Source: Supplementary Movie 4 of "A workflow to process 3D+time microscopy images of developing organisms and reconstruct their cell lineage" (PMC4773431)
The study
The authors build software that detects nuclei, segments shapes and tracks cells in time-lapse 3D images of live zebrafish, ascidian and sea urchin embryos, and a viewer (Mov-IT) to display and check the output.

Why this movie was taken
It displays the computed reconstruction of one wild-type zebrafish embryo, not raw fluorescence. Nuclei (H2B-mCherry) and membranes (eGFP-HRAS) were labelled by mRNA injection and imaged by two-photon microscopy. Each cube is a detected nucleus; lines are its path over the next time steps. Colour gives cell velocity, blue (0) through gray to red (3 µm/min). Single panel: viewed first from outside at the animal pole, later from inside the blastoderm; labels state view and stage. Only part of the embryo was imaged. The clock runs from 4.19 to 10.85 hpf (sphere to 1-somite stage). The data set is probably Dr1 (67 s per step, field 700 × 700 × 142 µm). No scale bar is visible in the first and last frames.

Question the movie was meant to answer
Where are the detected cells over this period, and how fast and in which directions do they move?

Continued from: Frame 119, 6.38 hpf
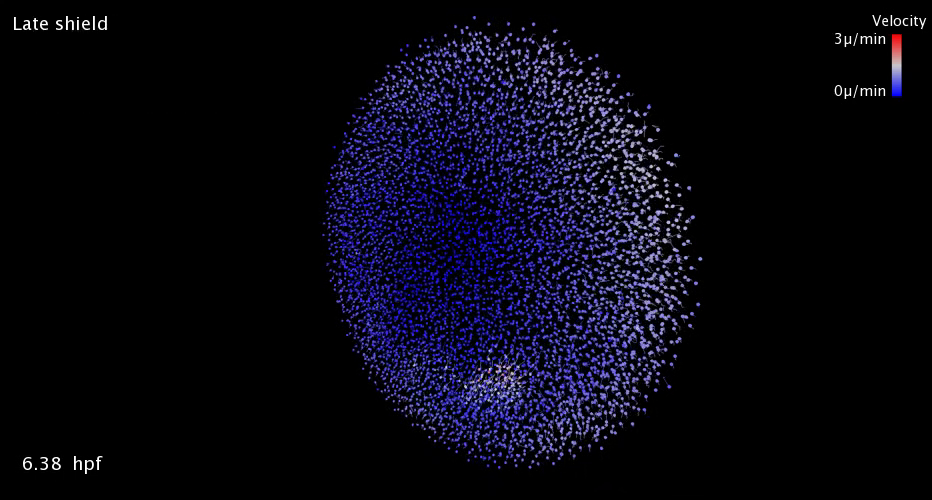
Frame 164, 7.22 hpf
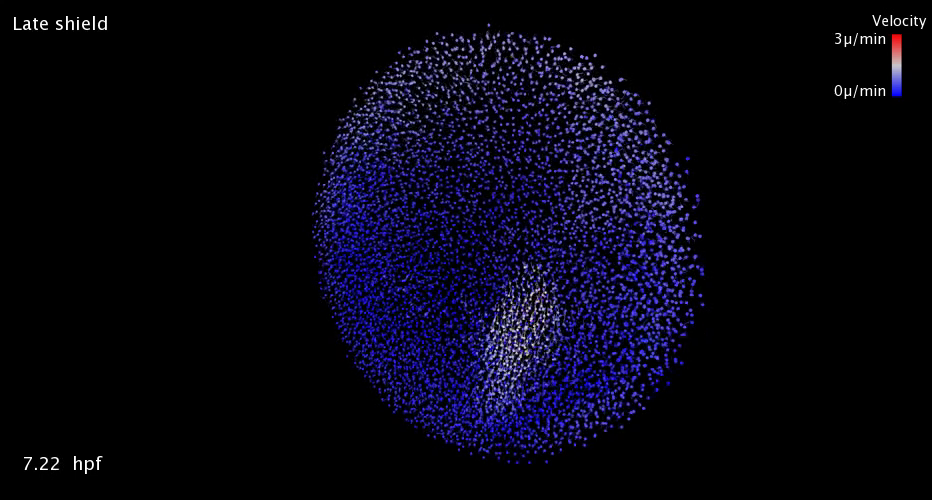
The presumed prechordal plate progenitors migrate as a cohesive group toward the animal pole, and the patch becomes a tongue. The leading cells accelerate to almost 2 µm/min around 6.66 hpf, then the group eases to about 1.2–1.3 by 7.22, with slower cells trailing. Their paths stay nearly parallel and the front advances steadily. The lengthening probably reflects more internalized cells following into the imaged volume, since the labelled hypoblast group of this embryo grows severalfold over this period; axial extension and viewpoint tilt may add a little.

The cells around the tongue, mostly near 0.5 µm/min, do not share this movement. Nuclei in the tongue therefore slide past slower epiblast, presumably beneath it, which strengthens the mesendoderm interpretation and the assignment of this side as dorsal. In other work, E-cadherin adhesion keeps such migration cohesive, and Wnt/PCP signalling through Frizzled7 permits it without supplying the direction [PMC6365057].

Elsewhere, the near rim slows while the end opposite the tongue speeds up to about 1–1.5 µm/min, moving away from the slow centre, and the slowest zone shifts dorsally. Epiboly and some residual whole-embryo drift probably both contribute.

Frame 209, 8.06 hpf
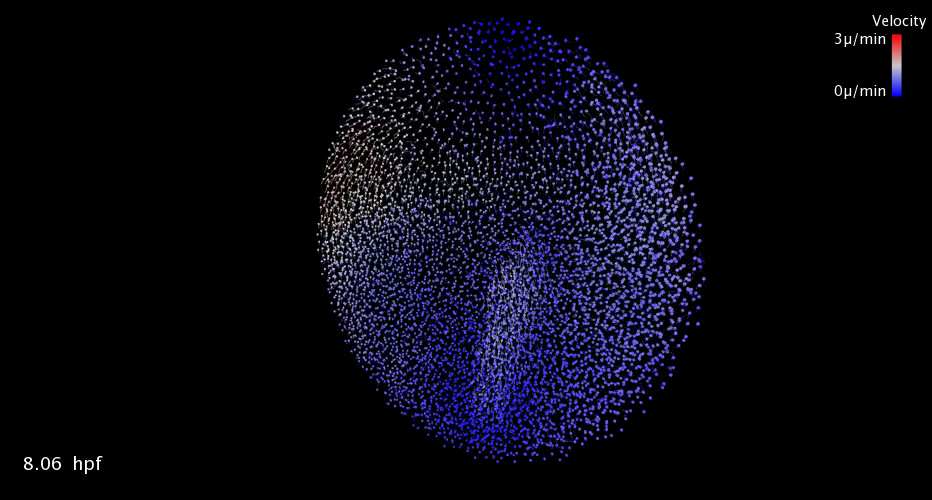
The dorsal axial cells stop outrunning their neighbours and become a longer, narrower column. The tongue, probably prechordal plate with notochord precursors following, falls from about 1.2 µm/min at 7.4 hpf to about 0.8 by 7.7, then recovers to about 1 along its shaft by 8.06, while its front advances only a little. Narrowing with lengthening fits convergence and extension, which in other work depends on Wnt/PCP-guided mediolateral intercalation, though these frames do not resolve neighbour exchange.

As the tongue slows, the surrounding cells speed up and move the opposite way, toward the dorsal end, along both walls of the cap. Whole-embryo drift opposing the migration may explain part of this. Neural ectoderm could also be flowing backward over the migrating mesendoderm, as in other work from 7.5 hpf onward [PMC12227548].

On the far wall, nuclei accelerate to about 1.7 µm/min along well-aligned paths, while the end opposite the tongue becomes sparse and slow. By 7.91 hpf, a fairly sharp limit separates this sparse tissue from denser, slower dorsal cells. A roll could produce the broad gradient but not so sharp a step. The authors' labelling of this embryo places cells on both sides of it in the epiblast, so it is probably the edge of the thick future neural plate against thin non-neural ectoderm.

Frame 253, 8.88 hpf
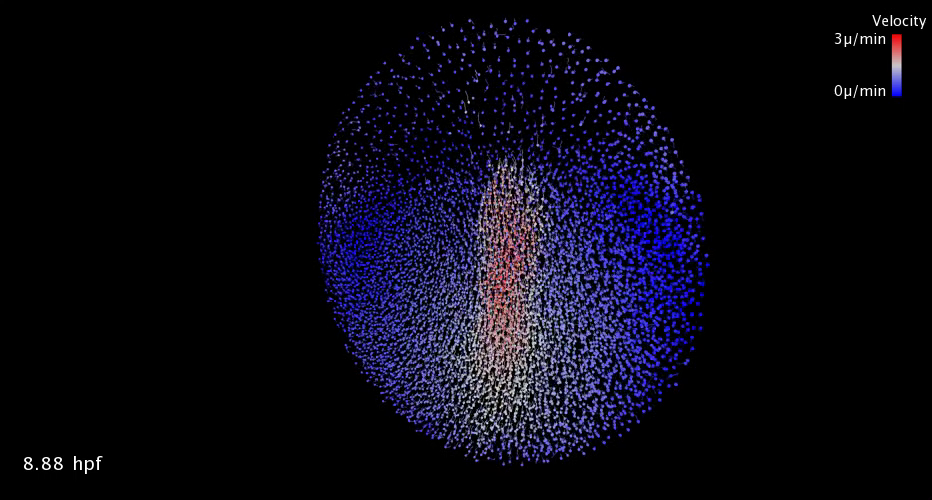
The dorsal axis resumes its advance: the axial column speeds up from roughly 1 to about 1.4 µm/min by 8.47 hpf, then to about 2 along its shaft by 8.88. Its front pushes steadily past the cap's centre. Cells on both flanks slow to about 0.5 µm/min or less, so drift alone cannot explain the acceleration, and the slowdown at 8.06 was temporary.

Speed peaks in the midline core rather than at the front, and falls off gradually to the sides near the column's base. In other work, rear mesendoderm cells likewise come to outrun those at the front [PMC12227548]. That suggests push from extension behind, probably as notochord precursors intercalate, added to migration of the prechordal plate. The paired slow zones give the first clear left–right symmetry. They look like the still centres of two swirls, because cells at the outer edges of the cap move back while the axis moves forward; paired vortices beside the midline have been described in the anterior neural plate at 8.5 hpf [PMC12227548].

The far wall's fast motion fades, yet the step in cell density persists, sharpens and now lies near the advancing front. It spans both flanks with a similar outline, as expected for the anterior edge of the neural plate meeting thin non-neural ectoderm, although an internalized layer beneath could add to it.

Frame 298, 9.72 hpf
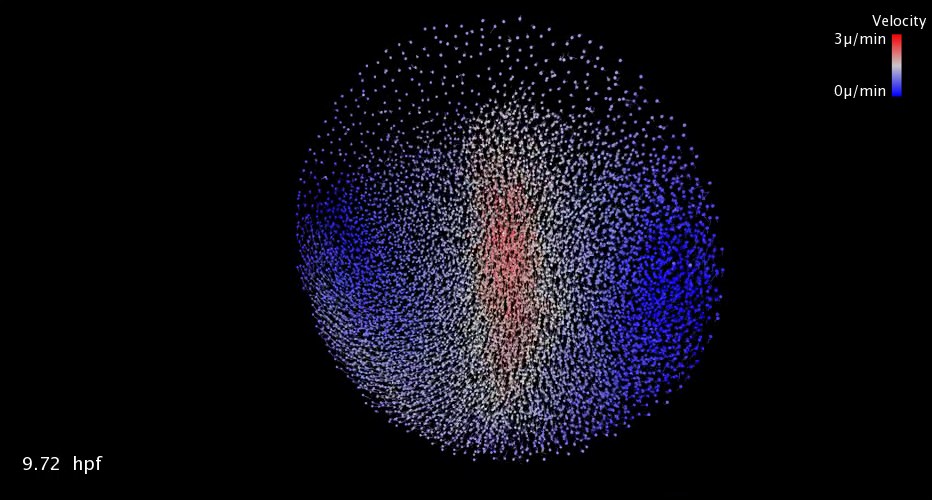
The dorsal axis makes its fastest advance so far, then its front slows while the trunk behind keeps moving. Until about 9.29 hpf, axial cells reach 2–2.3 µm/min along nearly the whole column, front included, which weakens my 8.88 hpf inference of push from behind: prechordal plate migration and axial extension probably both contribute. By 9.59–9.72 the leading cells ease to about 1.5, spread sideways and advance into the sparse tissue, blurring the density step at the midline; on the flanks it remains. The prechordal plate is probably decelerating as it passes under the neural plate's anterior edge, at the front of the future head, while notochord extension sustains the faster core behind.

Beside the column, neighbouring cells speed up to about 1–1.5 µm/min, so movement grades laterally, perhaps through coupling to neural and paraxial tissue. On both flanks, cells now circulate around a slow centre: forward beside the axis, backward along the outer edge and inward behind. This supports the paired swirls proposed at 8.88. Posterolateral cells on one flank accelerate toward the axis, as convergence would give; those on the opposite flank do the same at roughly half the speed, so drift may contribute to the asymmetry.

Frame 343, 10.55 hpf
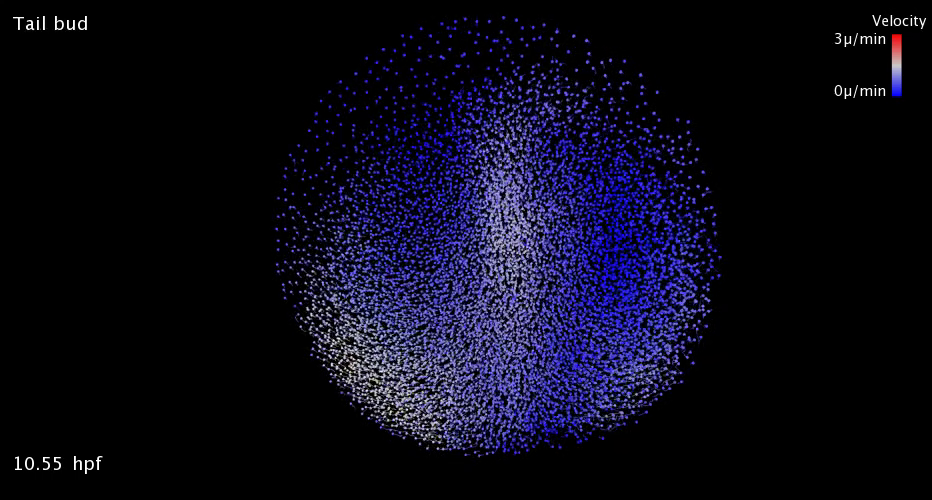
The embryo moves from rapid axial advance to a slower phase in which convergence from the flanks stands out. Axial cells hold about 2 µm/min until about 9.85 hpf, drop to about 1.6 by 10.00, and reach roughly 1–1.2 along the shaft by 10.55, with the front slower still, at about 0.8. The prechordal plate still creeps forward, while notochord and overlying neural tissue extend more gently. By standard timing, epiboly closes around tail bud, the label shown by 10.14, but the yolk plug lies outside this volume.

Posterolateral cells on the previously faster flank rise to about 1.5 µm/min by 10.00 and largely keep that speed as the axis slows, so drift alone is unlikely. On the opposite flank, posterolateral cells move toward the axis throughout, more slowly; the slow zone there moves inward, and by 10.40–10.55 these cells reach about 1 µm/min. Two flanks moving toward the midline from opposite sides cannot be a drift, so convergence is bilateral though unequal, and the paired slow centres strengthen the swirl interpretation. In other work, paraxial and neural cells keep converging now, narrowing the neural plate.

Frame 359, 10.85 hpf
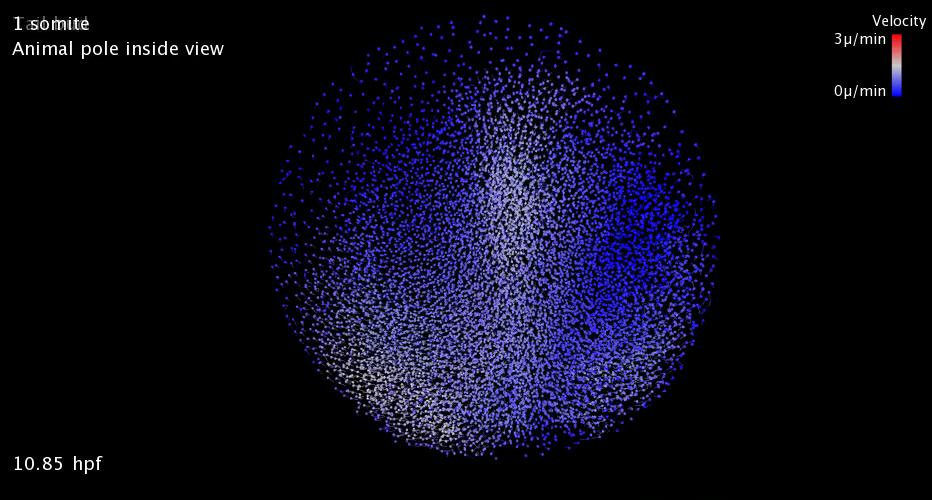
The embryo enters the 1-somite stage, labelled by 10.70 hpf, in a slow, fairly steady regime. Axial cells stay near 1 µm/min along the shaft with only brief dips, and the leading cells read about 0.7–0.9. The prechordal plate therefore still advances a little, more slowly than before, while the notochord and neural tissue behind extend gently.

The two flanks become more alike. Posterolateral cells on the fast flank ease slightly below 1.5 µm/min, while those on the other keep about 1 and the moving region spreads inward toward the base of the axis, most clearly by 10.70–10.80. Cells on both sides move toward the axis, which supports bilateral convergence, although small whole-embryo drift could shift the balance. The slow centre on the weaker flank persists.

In other work, such convergence narrows the neural plate and gathers paraxial mesoderm as segmentation starts; nuclei alone show no somite boundary here. The upcoming paths shorten at the very end probably because tracking runs out, not because cells stop.

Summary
The zebrafish blastoderm first spreads as one sheet, then its tissues move separately. From 4.19 to about 5.0 hpf, deep cells speed up, slow and turn together, reaching about 2.5 µm/min near 4.8 hpf, because a whole-embryo shift is added to doming and early epiboly. From about 5.0 to 6.1 hpf a slow centre with faster surroundings mostly reflects epiboly: in the raw recording of the same embryo, cells move outward on all sides at about 1 µm/min, then slow toward shield stage. By 6.22–6.38 hpf a compact group accelerates on one side, probably internalized prechordal plate progenitors, which marks that side as dorsal. They migrate toward the animal pole as a tongue, the leaders reaching almost 2 µm/min near 6.66 hpf while cells around them stay near 0.5. The axis slows below 1 by 7.7 hpf, then reaches 2–2.3 between 8.88 and 9.85 hpf, as anterior migration and notochord extension probably combine. After 10 hpf the axis slows to about 1 and its front creeps on at about 0.8, while posterolateral cells keep moving toward the axis. In other work, Wnt/PCP-guided intercalation drives such convergence and extension, lengthening the body axis.

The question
Partly answered. The movie shows well where detected cells lie within the imaged cap, and which are fast or slow. Deep cells fill the cap fairly evenly at 4.19 hpf; at 7.22 hpf a fast dorsal tongue stands among slow neighbours; by 10.85 hpf a moderately fast axis lies between slow flank centres, with unequal posterolateral convergence behind. Direction is clear for coherent groups: the axis advances toward and past the animal pole, and posterolateral cells approach the axis from both sides. Early directions cannot be read from this movie alone, because drift is not removed and the viewpoint tilts (5.18, 5.90 hpf); the fixed view of the raw recording shows the outward spreading. Tissue identities and layers need the authors' labelled version of this embryo, and the blastoderm margin is not shown.

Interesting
1. The axis advances in two bouts, near 6.4–7.4 and 8.5–9.85 hpf. This could mark a handover from prechordal plate migration to notochord extension. Confidence is moderate to low, since drift or backward flow of the neighbouring tissue may explain part of the lull. Subtract rigid motion from the tracks, use *gsc* and *noto* reporters, and compare PCP mutants.

2. Slow centres flank the axis, and cells circulate around both: forward beside the axis, back along the outer edges. Paired ectodermal swirls are likely, as described beside the midline at 8.5 hpf [PMC12227548]; in that work they subside after 8.75 hpf, whereas here circulation is still seen at 9.5–9.7. Posterolateral convergence is faster on one side, but true left–right asymmetry is doubtful because tilt or drift could cause it. Repeat in several embryos with whole-embryo light-sheet imaging, tracking epiblast and mesoderm separately.

3. A step in nuclear density appears by 7.91 hpf and persists on both flanks near the axial front, blurring at the midline by 9.72. The authors label cells on both sides as epiblast, so it is probably the anterior edge of the thick neural plate against thin non-neural ectoderm. An internalized layer ending there is less likely. Confidence is moderate. Check depth sections of the membrane channel with neural and mesendoderm reporters.

